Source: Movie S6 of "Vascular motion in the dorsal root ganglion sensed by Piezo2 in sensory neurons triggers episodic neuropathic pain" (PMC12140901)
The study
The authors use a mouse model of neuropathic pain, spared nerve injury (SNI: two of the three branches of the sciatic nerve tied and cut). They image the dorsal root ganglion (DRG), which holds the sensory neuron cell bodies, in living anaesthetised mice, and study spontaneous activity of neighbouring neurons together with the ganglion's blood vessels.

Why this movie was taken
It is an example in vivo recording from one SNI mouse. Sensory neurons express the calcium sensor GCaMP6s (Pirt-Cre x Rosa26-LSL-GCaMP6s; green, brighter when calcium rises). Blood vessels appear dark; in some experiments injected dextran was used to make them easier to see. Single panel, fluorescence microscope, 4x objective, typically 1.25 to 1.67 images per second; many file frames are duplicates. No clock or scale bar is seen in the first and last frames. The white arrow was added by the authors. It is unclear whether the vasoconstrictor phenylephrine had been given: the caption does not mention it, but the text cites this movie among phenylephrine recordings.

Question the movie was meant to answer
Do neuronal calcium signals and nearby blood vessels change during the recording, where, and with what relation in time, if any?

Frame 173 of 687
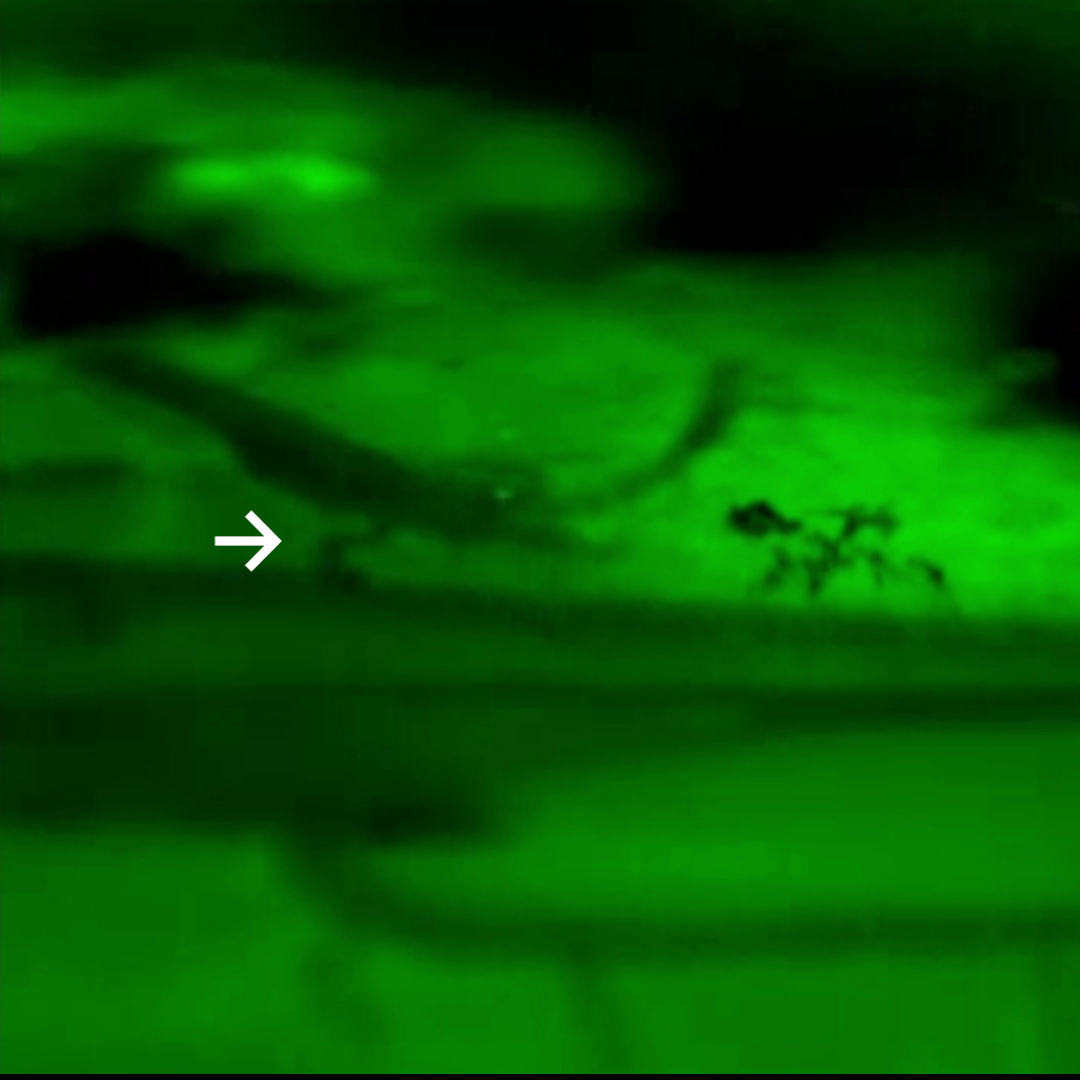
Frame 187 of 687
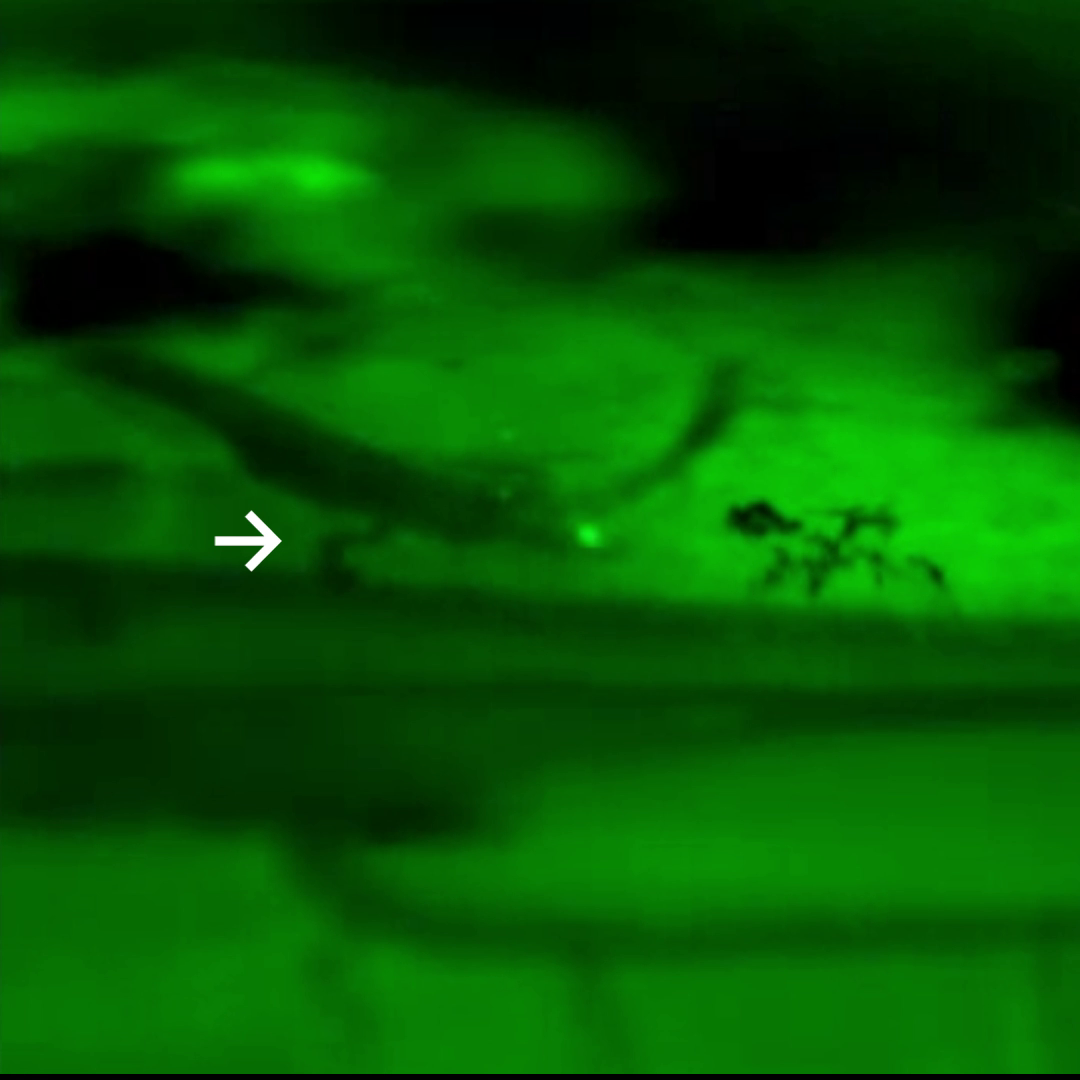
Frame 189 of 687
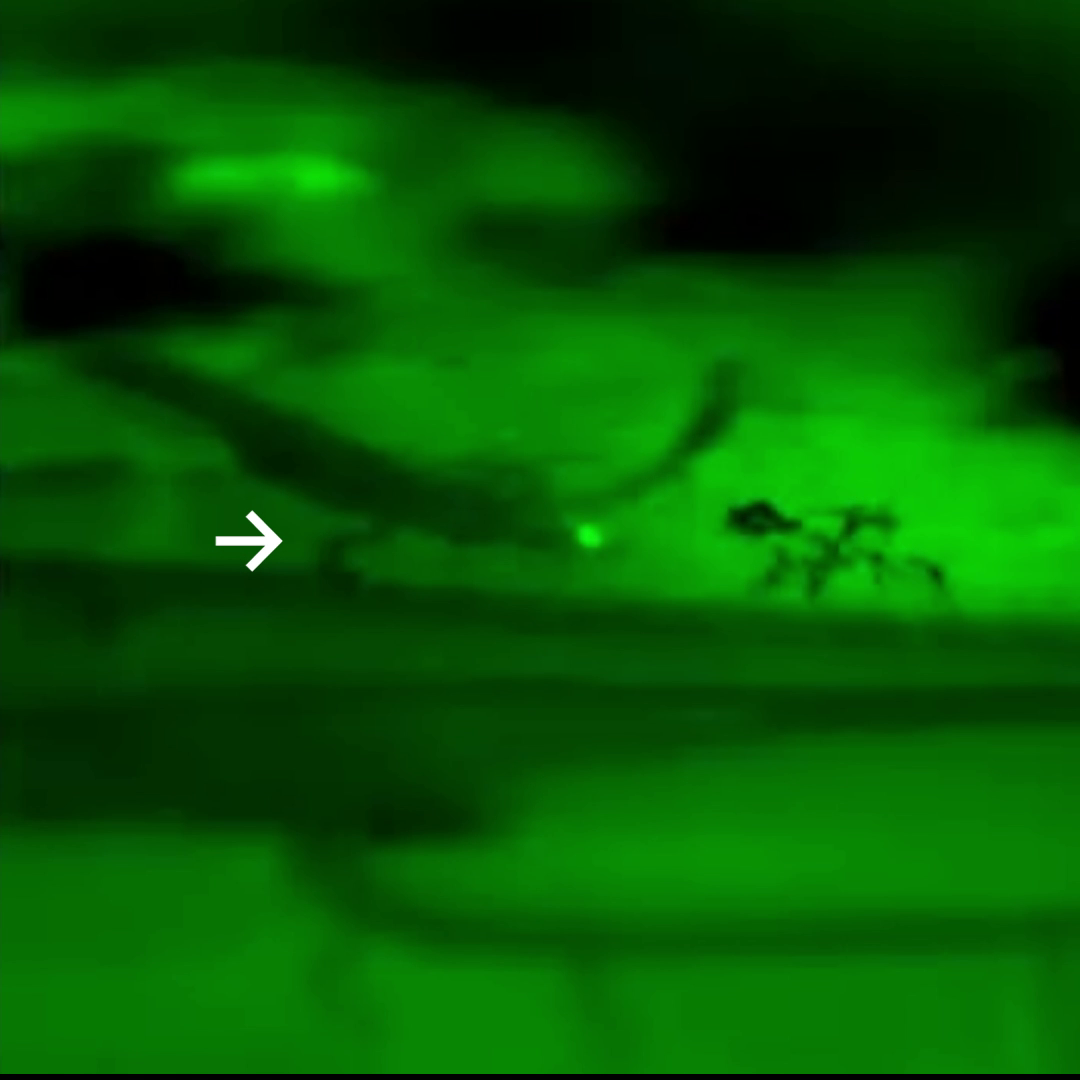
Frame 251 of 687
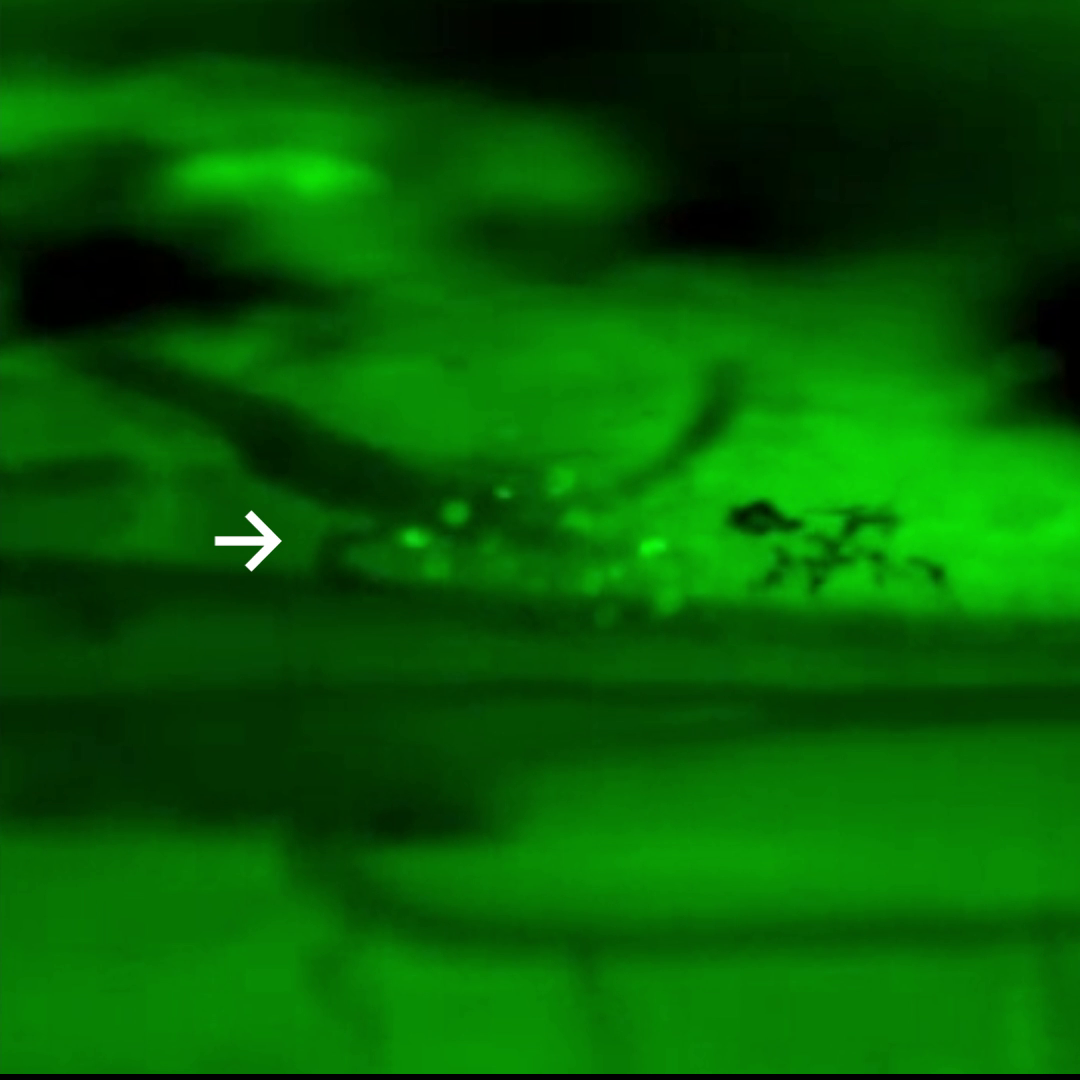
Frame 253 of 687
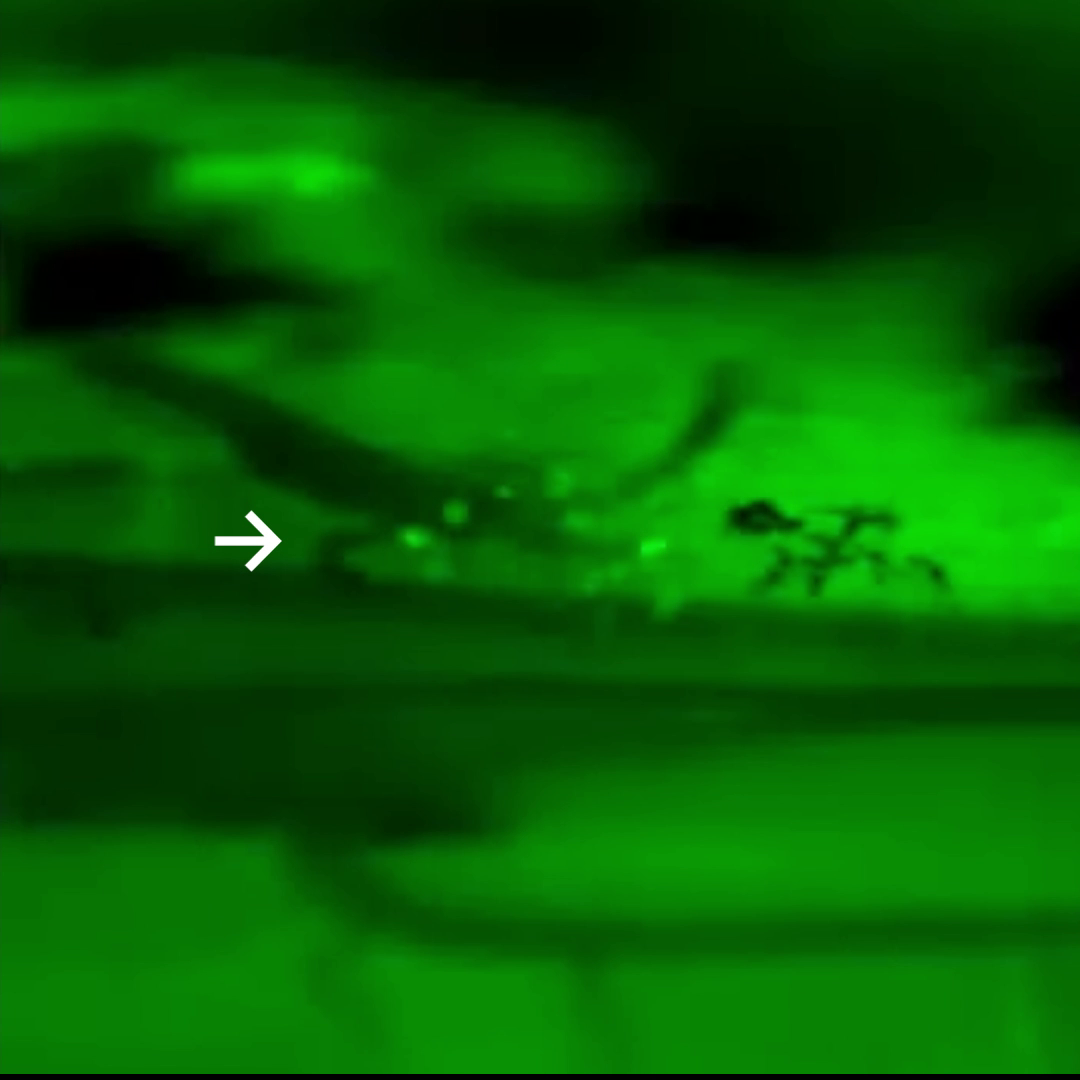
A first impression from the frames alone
Staggered recruitment of a neighbouring cluster, each neuron running its own burst of similar length. The frames show one soma beyond the junction firing alone (187), an adjoining soma joining (196), then about fifteen cells bright by 215 to 235. They fade one by one (274, 294) and are dark by 313. Late starters mostly finish late. A common input would be expected to start and stop cells together; this pattern fits local recruitment by potassium, ATP or glial coupling, followed by cell-autonomous bursts. That satellite glia and ATP can cross-excite ganglion neurons is established; that they do so here is inference.

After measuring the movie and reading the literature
Firing in some ganglion clusters starts outward
In 3 of 4 firing clusters measured in nerve-injured mouse ganglia, neurons started one after another, on average later the further they lay from the starting cells, but the movies cannot say whether cells excite each other or a vessel movement sweeps past them.

The paper describes clustered firing as neighbouring sensory neurons firing simultaneously. In Movie S6 they do not start simultaneously. One soma near the vessel junction rises at file frame 185, its neighbour at 191, others at 196-216 and the last at 224-233. Across hand-placed somata, onset rises with distance from the first cell (rho 0.75, p 0.0004, n=16 beyond it). Automatic picking is weaker (0.48, p 0.027) and the pairwise Mantel tests are not significant. One near cell starts late, and the best-fitting origin is not the first cell. This is a noisy outward tendency, not a clean wavefront.

The first reading needs two corrections. Three cells had already fired in a small prelude, and two of them fired again in the cluster. Bursts are not of similar length: 18 to 109 frames at half maximum, with only a moderate onset-offset link (rho 0.50).

Counting every cluster measured with a fixed origin, 3 of 4 show outward order: S6, S7 (rho 0.76, n=48) and one focus of S4 after phenylephrine (0.53, n=23). S4's baseline cluster does not (0.20, p 0.23), although an earlier, less controlled run gave 0.48. The whole S4 phenylephrine event had no single-origin order (0.03), and I isolated the focus after seeing that. S7 is the clearest case: a compact patch grows over about 150 frames. S5 and S8 were not measurable by my method, S3 was only viewed, and no uninjured ganglion was tested.

The cause is untested. Chemical or glial coupling fits, but so does a strain or flow change travelling through vessels, which the paper's Piezo2 and poking experiments favour as a trigger. In S6 a point at the vessel junction predicts order as well as the first cell does (0.79), so the two are inseparable. The arrowed vessel does not predict order, which counts only against direct activation from that segment. My vessel traces were too compressed to help.

Figures 2D and 5D of the source already plot staggered onsets. What remains new is the relation of onset to position. I did not find that in Figures 1, 2 or 5, the supplement or the text passages read. Figures 3, 4, 6, 7 and 8 were not opened, and the group's first cluster-firing paper could not be reached, so novelty is provisional. The deciding experiment is raw stacks with onset mapped against soma distance and vessel motion together, repeated under gap-junction or P2-receptor block after a standard vessel poke.

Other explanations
1. Spreading vascular or mechanical stimulus, about 40%, equal to the favoured account. Strain or flow change moving through the capillary bed activates Piezo2 cells in turn. For: Piezo2 knockdown, blocker and poke data; S6 caption says firing followed onset of flow in an adjacent vessel; a point at the vessel junction predicts order (rho 0.79), as well as the first cell does. Against: the arrowed vessel does not predict order, and E and F, among the cells nearest it, start last. My vessel traces were dominated by compression blocks and the trunk region was probably contaminated by nearby cells, so they decide nothing.
2. One common stimulus with cell-specific delays, about 15%: explains stagger and S4 baseline, not the radial order in S6 and S7.
3. Compression, focus or light spread, about 5%: distorts dim onsets, does not explain separate remote somata lighting in order.

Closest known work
Nearest paper opened: PMC12140901, the source itself. Same: clusters, preludes and staggered single-cell traces (Figs 2D, 5D). Left as new: onset order related to position, in 3 of 4 clusters. No other paper was opened. Abstracts only: PMC4549732 (cross-excitation in sensory ganglia considered chemical and increased in chronic pain; no recruitment order in abstract); PMC9330736 (ATP analogue activates satellite glia and raises DRG excitability in vivo; drug-evoked); PMC11024818 (satellite glia time-locked only in a subset, in painful states, with suprathreshold stimuli; tempers the glial reading). The original cluster-firing paper (source reference 3) and earlier gap-junction coupled-activation work were not returned and could already report spatial order.

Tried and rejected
Left-right or top-bottom sweep in S6: onset against x -0.34 (p 0.20), y -0.14 (p 0.61). Arrowed vessel (-0.31, p 0.23) and upper-left trunk (-0.28, p 0.27) as origins. Earlier S7 runs: rho 0.43, p 0.002 with an artefactual first cell; 0.23, p 0.013, Mantel 0.21, p 0.002, nearest-earlier p 0.91, with arrow and motion picks. S4 phenylephrine whole event: 0.03, p 0.40; 0.34, p 0.015, Mantel p 0.64, nearest-earlier p 0.27. S4 baseline nearest-earlier p 0.035 but Mantel p 0.66. A check replaced these by fixing visible starting cells and regions after viewing, so its p values are optimistic and uncorrected for repeated analyses. Vessel kymographs uninformative.

